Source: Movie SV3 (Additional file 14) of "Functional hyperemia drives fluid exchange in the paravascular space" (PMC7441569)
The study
The authors simulate fluid in the paravascular space around penetrating arterioles of the mouse cortex, treating the brain as either rigid or soft, and use two-photon microscopy in awake mice to test the models' predictions.

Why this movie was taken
It is sample imaging data from a head-fixed Thy1-YFP mouse, free to run on a spherical treadmill, imaged through a polished, reinforced thinned-skull window over somatosensory cortex. Left: one imaging plane (such data were taken 30-120 µm below the pial surface), registered to hold the vessel centre fixed. Magenta is Texas Red dextran in the blood (vessel lumen); green is YFP in processes of a sparse set of neurons (brain tissue). White outline: vessel wall reference; white cross: brain tissue reference. Right: a graph, filled in over time, of arterial wall displacement (magenta, left axis) and brain tissue displacement (green, right axis, different scale), in µm. Printed clock from 0 to 52 s; scale bar 10 µm.

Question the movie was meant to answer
Does the brain tissue around the vessel move when the vessel wall moves, and if so, how do the two compare in size and timing?

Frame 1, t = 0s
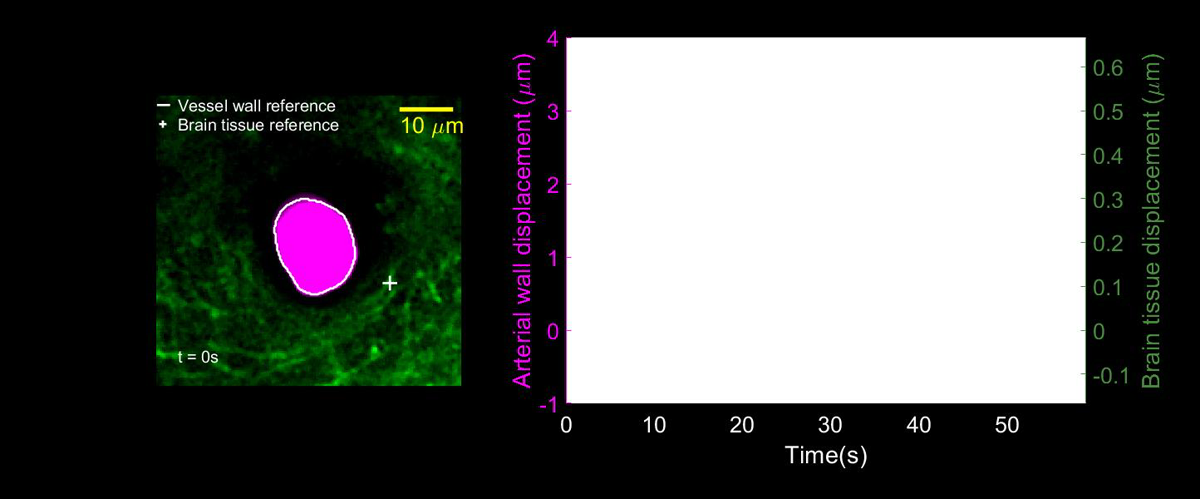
A penetrating arteriole, cut across as it dives into somatosensory cortex, sits at its baseline calibre: Texas Red plasma fills a slightly oval lumen roughly 15 by 18 µm across, and its edge matches the reference outline. The unlabelled band around it must hold the endothelium and smooth muscle, the fluid-filled paravascular space and probably astrocyte endfeet, so its width is not the fluid space alone. The band is lopsided, broad on one flank and narrow on the opposite side. Beyond it, YFP-filled neuronal processes form the neuropil, some curving around the vessel; because only some neurons express YFP, dark patches there need not be empty.

Arteriolar smooth muscle sets the lumen's size. In awake mice, locomotion and local neural activity are known to relax it, dilating the vessel over about a second or more, with slower recovery. Dilation must displace paravascular fluid, push the tissue outward, or both. Cortex is very soft, so pressure in the fluid could deform it before the wall touches it. The tissue reference, about 7 µm from the lumen edge, tests this: rigid brain would stay put, while compliant brain would shift with the wall.

No displacement has been plotted yet, so this frame serves as the starting reference.

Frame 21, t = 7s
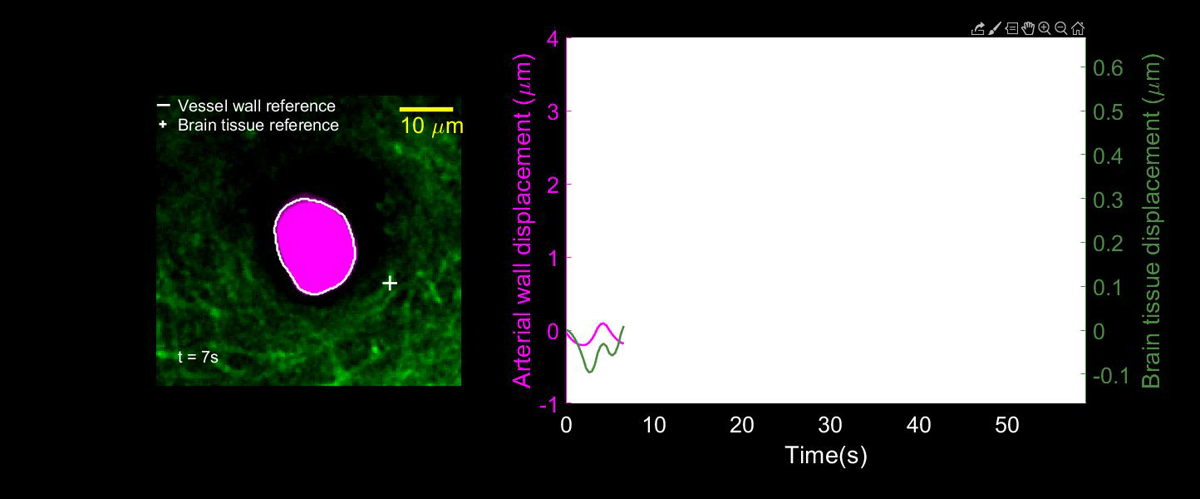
The arteriole stays near resting calibre, with no sustained dilation yet. Its Texas Red-filled lumen still fits the reference outline, while the plotted wall displacement wavers from about -0.2 µm near 2 s to +0.1 µm near 4 s, then back to almost -0.2 µm. Small changes in smooth muscle tone could produce this. Spontaneous vasomotion near 0.1 Hz is known in awake cortex, but one swing of a few seconds cannot establish a rhythm, and it is far too slow for the mouse heartbeat.

The YFP-labelled neuropil shifts still less, dipping to about -0.1 µm near 3 s and returning to roughly zero, and its processes keep their places beside the tissue reference. The tissue's first dip trails the wall's by under a second, but by 7 s the tissue moves outward while the wall moves inward. Mechanical coupling is therefore unproven: residual brain motion or tracking error could rival these submicron shifts. A larger dilation would be a stronger test.

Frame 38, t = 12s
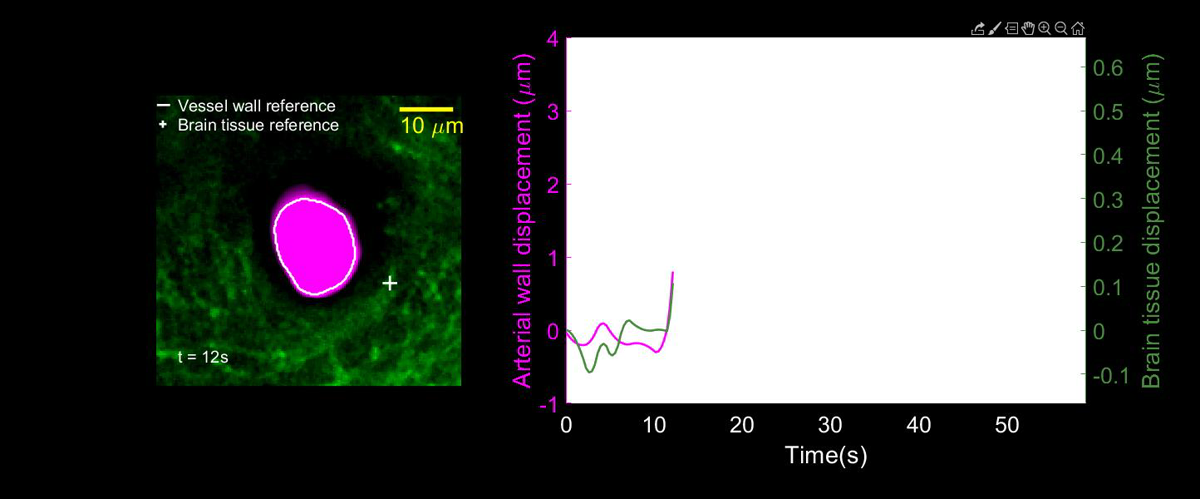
The arteriole has begun a real dilation, probably because its smooth muscle is relaxing. After drifting inward to about -0.3 µm near 10 s, the wall reverses and accelerates outward to about +0.8 µm, and Texas Red plasma now spills past the reference outline. The lumen expands unevenly, most at the end bordering the broad unlabelled band and least at the narrow side, perhaps because the fluid-rich or softer side resists less, although a tilted vessel could look similar.

The YFP-labelled tissue holds near zero while the wall starts outward, then moves the same way from about 11.4 s, reaching roughly 0.1 µm. That is about a tenth of the wall's travel from its trough, with onset nearly a second later. This favours compliant tissue pushed through the intervening layer, and strengthens the case for coupling. Locomotion may have triggered the dilation, but no running record is shown; the neuropil also looks blurred now, so brain motion could contribute to the tissue signal.

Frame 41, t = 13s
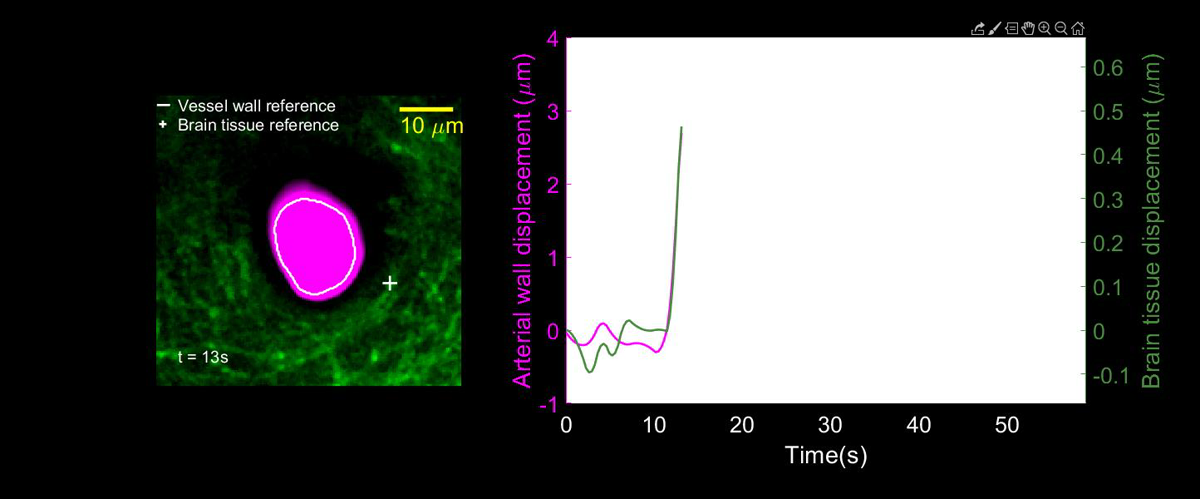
The arteriole's dilation is now in its fast phase, probably from continuing smooth muscle relaxation under arterial pressure. The plotted wall displacement climbs at about 2 µm/s, from +0.8 to roughly +2.8 µm in one second, with no sign of slowing. It runs close to the change in lumen diameter: the visible lumen edge itself has advanced only about 1.5 µm on average, most (about 2.6 µm) toward the broad unlabelled band and about 1.5 µm beside the tissue reference.

The YFP-labelled tissue now moves in step, climbing to about 0.46 µm, one sixth of the plotted wall value but nearly a third of the edge's own advance. The traces overlap because their axes differ sixfold, so the match means shared timing, with little lag left. Neuropil on the opposite flank moves outward too, in the opposite direction, so the tissue is being spread around the lumen, which a simple shift of the whole field could not do. That favours compliant tissue, although the neuropil is still blurrier than at rest and shows different detail, so brain motion may add to the plotted size.

If everything around the lumen were incompressible and moved only radially, tissue at this distance should shift about half as far as the edge. The remaining shortfall suggests that paravascular fluid is also escaping along the vessel, or tissue is moving out of plane; neither is visible here.

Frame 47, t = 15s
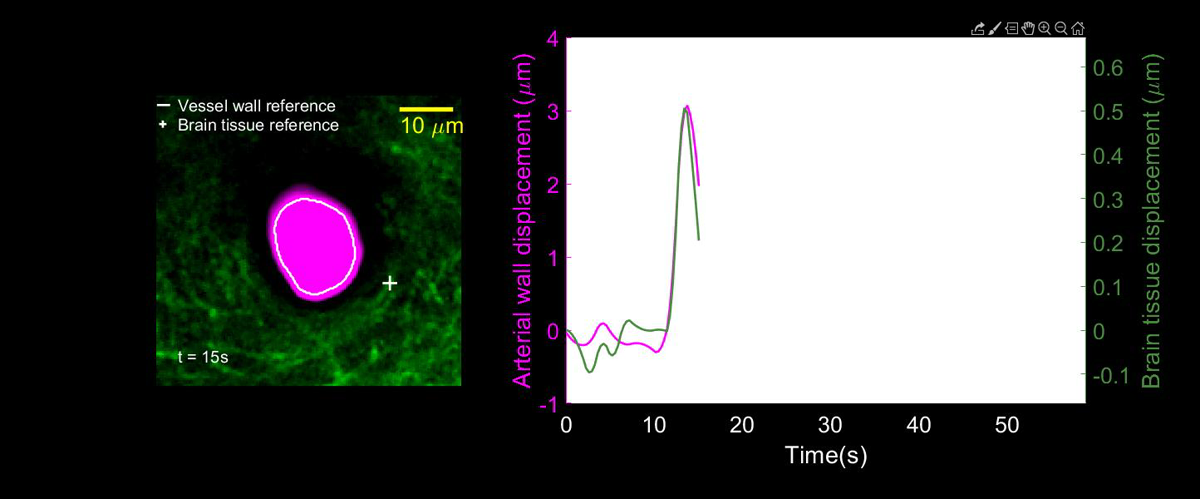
The arteriole's dilation has peaked and is reversing, probably as smooth muscle regains tone and wall elasticity helps draw it in. The wall reaches about 3.1 µm near 13.7 s, then falls to 2.0 µm by 15 s, slower than it rose. The lumen remains dilated, but its bulge toward the broad unlabelled band has begun to shrink.

The YFP-labelled tissue peaks at about 0.5 µm some 0.3 s earlier, and recoils proportionally further, to 0.2 µm: it has lost about 60% of its peak displacement, the wall about a third. Tissue rigidly attached to the wall would keep a fixed ratio, yet this one falls from a sixth to a tenth. Fluid pressure could explain that: it depends on wall speed, so as expansion slows and reverses, pressure drops and elastic tissue springs back first. The peak lead is about one frame, so the deeper fall is stronger evidence, though changing detail in the neuropil leaves out-of-plane motion possible.

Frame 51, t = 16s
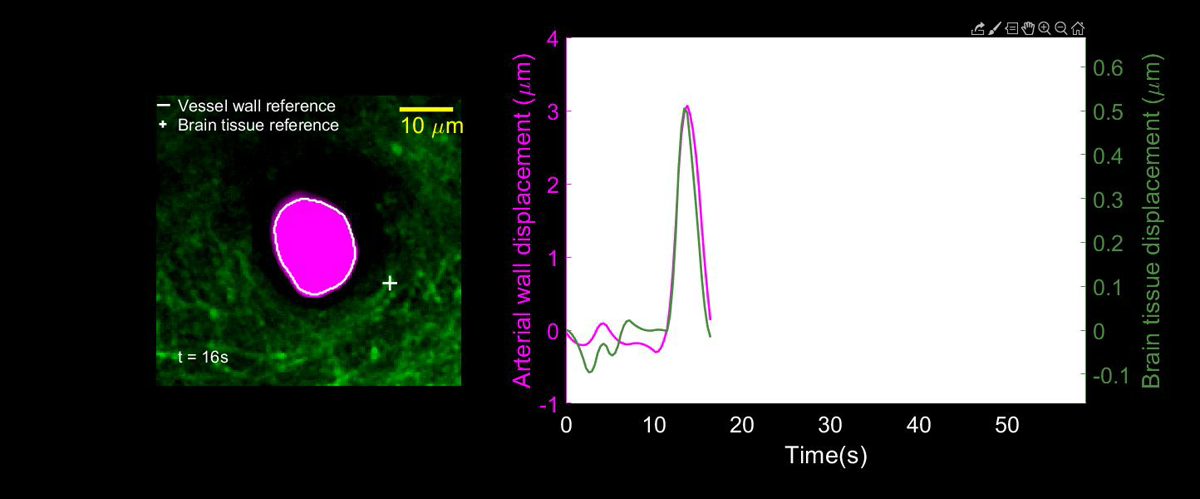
The arteriole has nearly returned to its resting calibre, probably because its smooth muscle has regained tone. The wall drops from 2.0 to about 0.15 µm in just over a second, slowing slightly near the end. The whole recoil takes about 2.7 s, not much longer than the rise, so this was a brief dilation rather than a sustained one. The lumen again fits its outline along most of its edge, with a small bulge left toward the broad unlabelled band.

The YFP-labelled tissue gets home first: it is near zero while the wall is still about 0.5 µm out, and the ratio of tissue to wall keeps falling. This strengthens the idea of fluid pressure acting on soft, elastic tissue, since a retracting wall lowers pressure and could draw tissue inward. Sluggish, viscous tissue should have lagged instead. The slight dip below zero is far smaller than the earlier baseline wobble, so it does not yet show suction, and drift in the tissue's zero could exaggerate the lead.

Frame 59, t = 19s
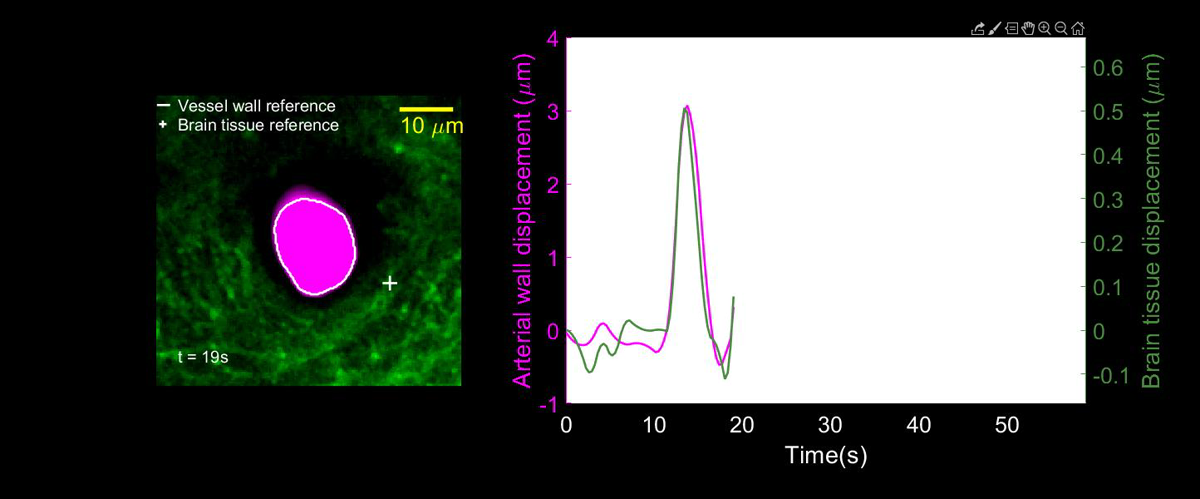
The arteriole overshoots its resting calibre and then reopens, probably as smooth muscle tone briefly exceeds baseline and eases again. The wall reaches about -0.45 µm near 17.5 s, then moves outward to roughly +0.3 µm, perhaps starting a second dilation. The lumen first pulls slightly inside its outline on the flank toward the tissue reference, while plasma at the broad-band end still spills past it and then spreads further. This uneven change could reflect local wall motion or a tilted vessel shifting in depth.

The YFP-labelled tissue follows into its own dip, about -0.11 µm, but not until 18.1 s, continuing inward for half a second after the wall reverses. It then rebounds to almost +0.08 µm. This fits suction by a retracting wall, yet the late reversal argues against my earlier idea that pressure tied to wall speed makes tissue lead. The dip only matches early baseline wobble, and the neuropil's changing detail leaves out-of-plane motion possible.

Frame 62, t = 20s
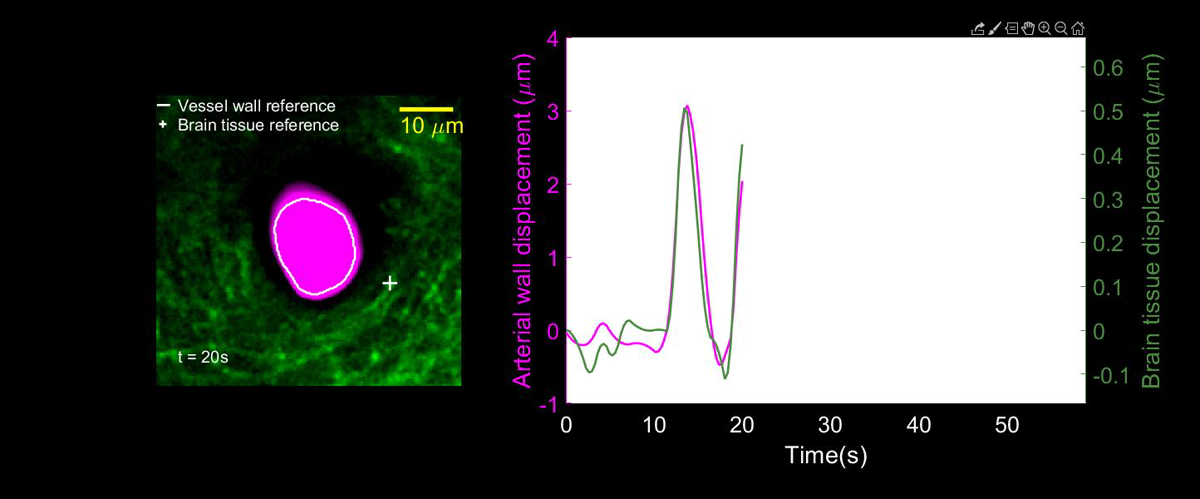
The arteriole is now clearly in a second dilation, probably from another bout of smooth muscle relaxation. The wall moves from +0.3 to about +2.0 µm in roughly a second, already slowing. Texas Red plasma spreads beyond the outline around nearly the whole lumen, still most toward the broad unlabelled band, but by about 1 µm toward the tissue reference too. This dilation begins about 7 s after the first, which could reflect vasomotion or renewed locomotion; the neuropil blurs at this onset as it did at the first, which leans toward body movement.

The YFP-labelled tissue again moves outward with the wall, from 0.08 to about 0.42 µm. Measured from their troughs, tissue has moved about a fifth as far as the wall, against about a seventh in the first rise. Its recurrence strengthens the case for coupling, but the neuropil's detail departs further from its resting pattern than in the first event, so brain motion may inflate this larger response. The tissue-to-wall ratio falls from about a quarter to a fifth as the wall slows, consistent with speed-dependent fluid pressure, but different starting offsets could contribute.

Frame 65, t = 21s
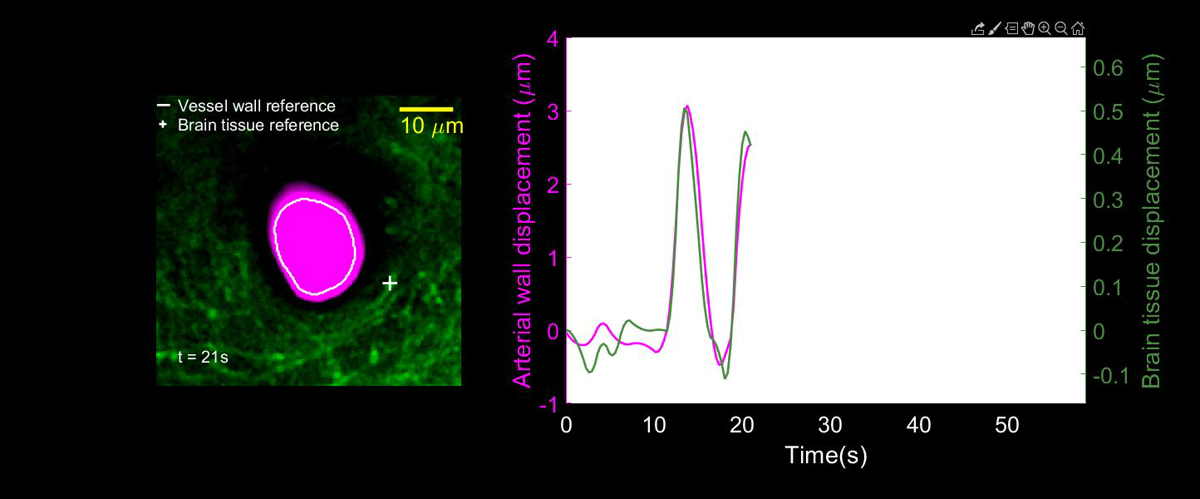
The arteriole's second dilation is nearing its limit, probably as smooth muscle relaxation tapers off and the stretched wall takes up more of the load. The wall gains only another 0.5 µm, from about 2.0 to 2.55 µm, and has almost stopped by 21 s. The Texas Red-filled lumen widens a little further on both flanks, including the one facing the tissue reference.

The YFP-labelled tissue trace stops first: it peaks near 0.45 µm at about 20.4 s, then eases back to 0.42 µm while the wall still creeps outward. In the first event this lead was about one frame; here it is about 0.6 s. A slowing wall would generate less fluid pressure and let elastic tissue recoil. Yet neuropil on opposite flanks of the vessel keeps moving apart until about 21 s, together with the wall, so the early turn probably belongs to the reference point or to a shift of the whole field. The neuropil also regains much of its resting detail in this second, so fading brain motion could contribute, and the reversal, about 0.03 µm, is smaller than the baseline wobble.

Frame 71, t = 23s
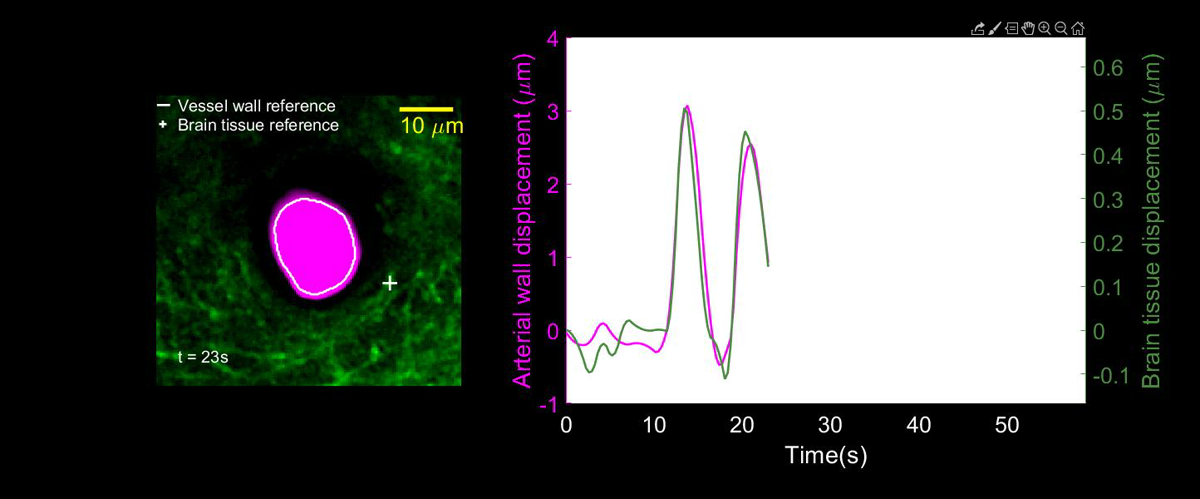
The arteriole is recoiling from its second dilation, probably as smooth muscle tone returns. After peaking near 21 s, the wall falls from about 2.55 to roughly 0.9 µm, at around 1 µm/s, clearly slower than the fast fall after the first dilation. The Texas Red-filled lumen draws back toward its outline, with plasma still spilling over mainly toward the broad unlabelled band.

The YFP-labelled tissue starts back first, but the wall catches up by about 22 s. Both then recoil together, and at 23 s the tissue sits near 0.15 µm, close to one sixth of the wall's displacement, each having lost about two thirds of its peak. After the first dilation the tissue ran ahead instead. A slower wall should create less suction, so the smaller lead fits speed-dependent pressure. Yet tissue that stays outward while the wall retracts cannot be driven by instantaneous wall speed alone; displacement must also be transmitted, perhaps through trapped fluid or the solid layers around the vessel.

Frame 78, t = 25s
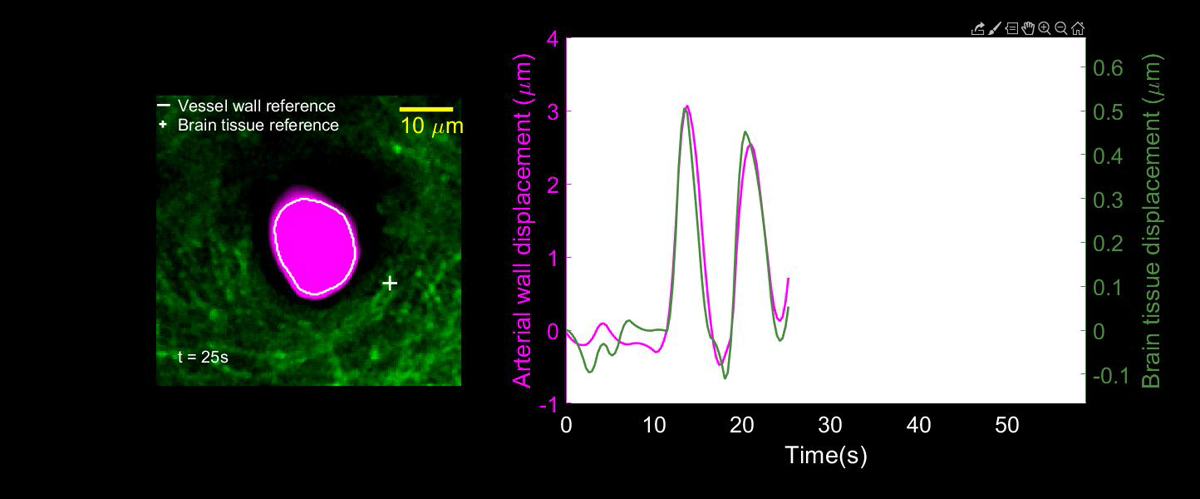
The arteriole finishes its second recoil and at once starts to reopen, probably because smooth muscle regains tone only briefly before relaxing again. The wall slows to a trough of about +0.13 µm near 24.2 s, then accelerates outward to +0.7 µm by 25 s. Unlike the first recoil it never passes inside resting calibre, and plasma still spills toward the broad unlabelled band, where it spreads again. Outward movements now begin near 10, 17.5 and 24 s. That roughly 7 s spacing could be vasomotion, but the neuropil has blurred within about a second of each onset, while comparably fast recoils left it sharp. Repeated bouts of body movement therefore look at least as likely; in awake head-fixed mice, small unmonitored movements are known to drive dilations that can be mistaken for vasomotion (PMC8802326).

The YFP-labelled tissue pulls ahead late in the recoil, reaching about -0.03 µm while the wall is still slightly outward, so the lead is not confined to the faster first recoil. Both then turn within about one frame, without the half-second tissue delay seen at 18 s. Tissue moves roughly one seventh as far as the wall, again supporting coupling, though the same blur leaves brain motion possible.

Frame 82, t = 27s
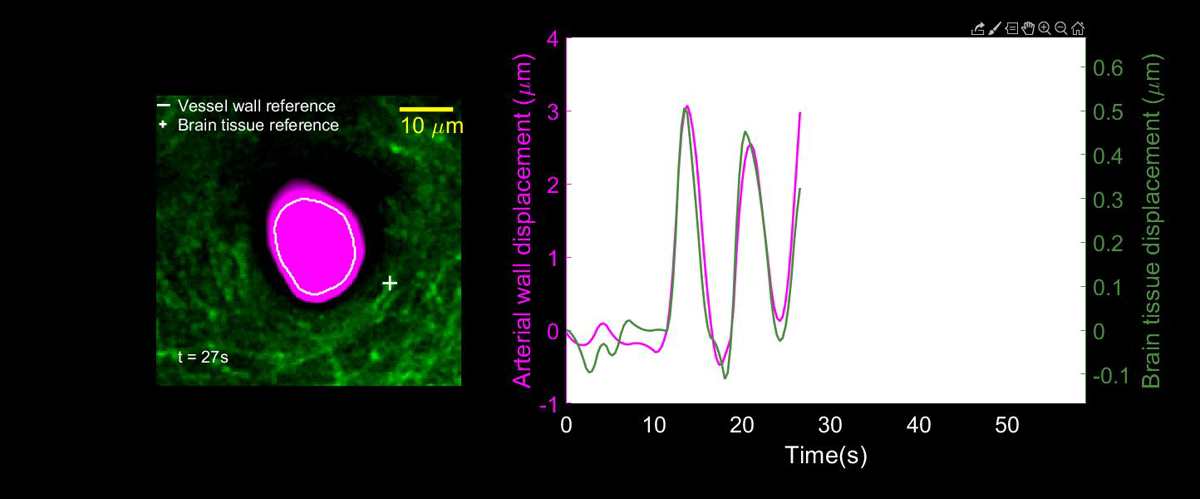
The arteriole is in its third dilation, which already exceeds the second and nearly matches the first, so its smooth muscle is probably still relaxing strongly. The wall moves from 0.7 to about 3.0 µm at a steady 1.8 µm/s or so, with no slowing yet. Texas Red plasma extends beyond the outline around nearly the whole lumen, by roughly 3 µm toward the broad unlabelled band and over 1 µm toward the tissue reference.

The YFP-labelled tissue again moves outward, from about 0.05 to 0.32 µm, but only one eighth as far as the wall since their troughs. It moved about a fifth as far in the second rise, and is now easing slightly while the wall does not. Pressure set by wall speed alone would not predict this, because the wall is moving almost as fast as in the first dilation, when tissue reached 0.46 µm at similar wall displacement. However, neuropil on opposite flanks of the vessel has moved apart by about 0.5 µm, as much as at the same stage of the first dilation. The tissue as a whole is therefore probably spreading normally, and the weak response at the reference may reflect a sideways shift or out-of-plane motion of the field.

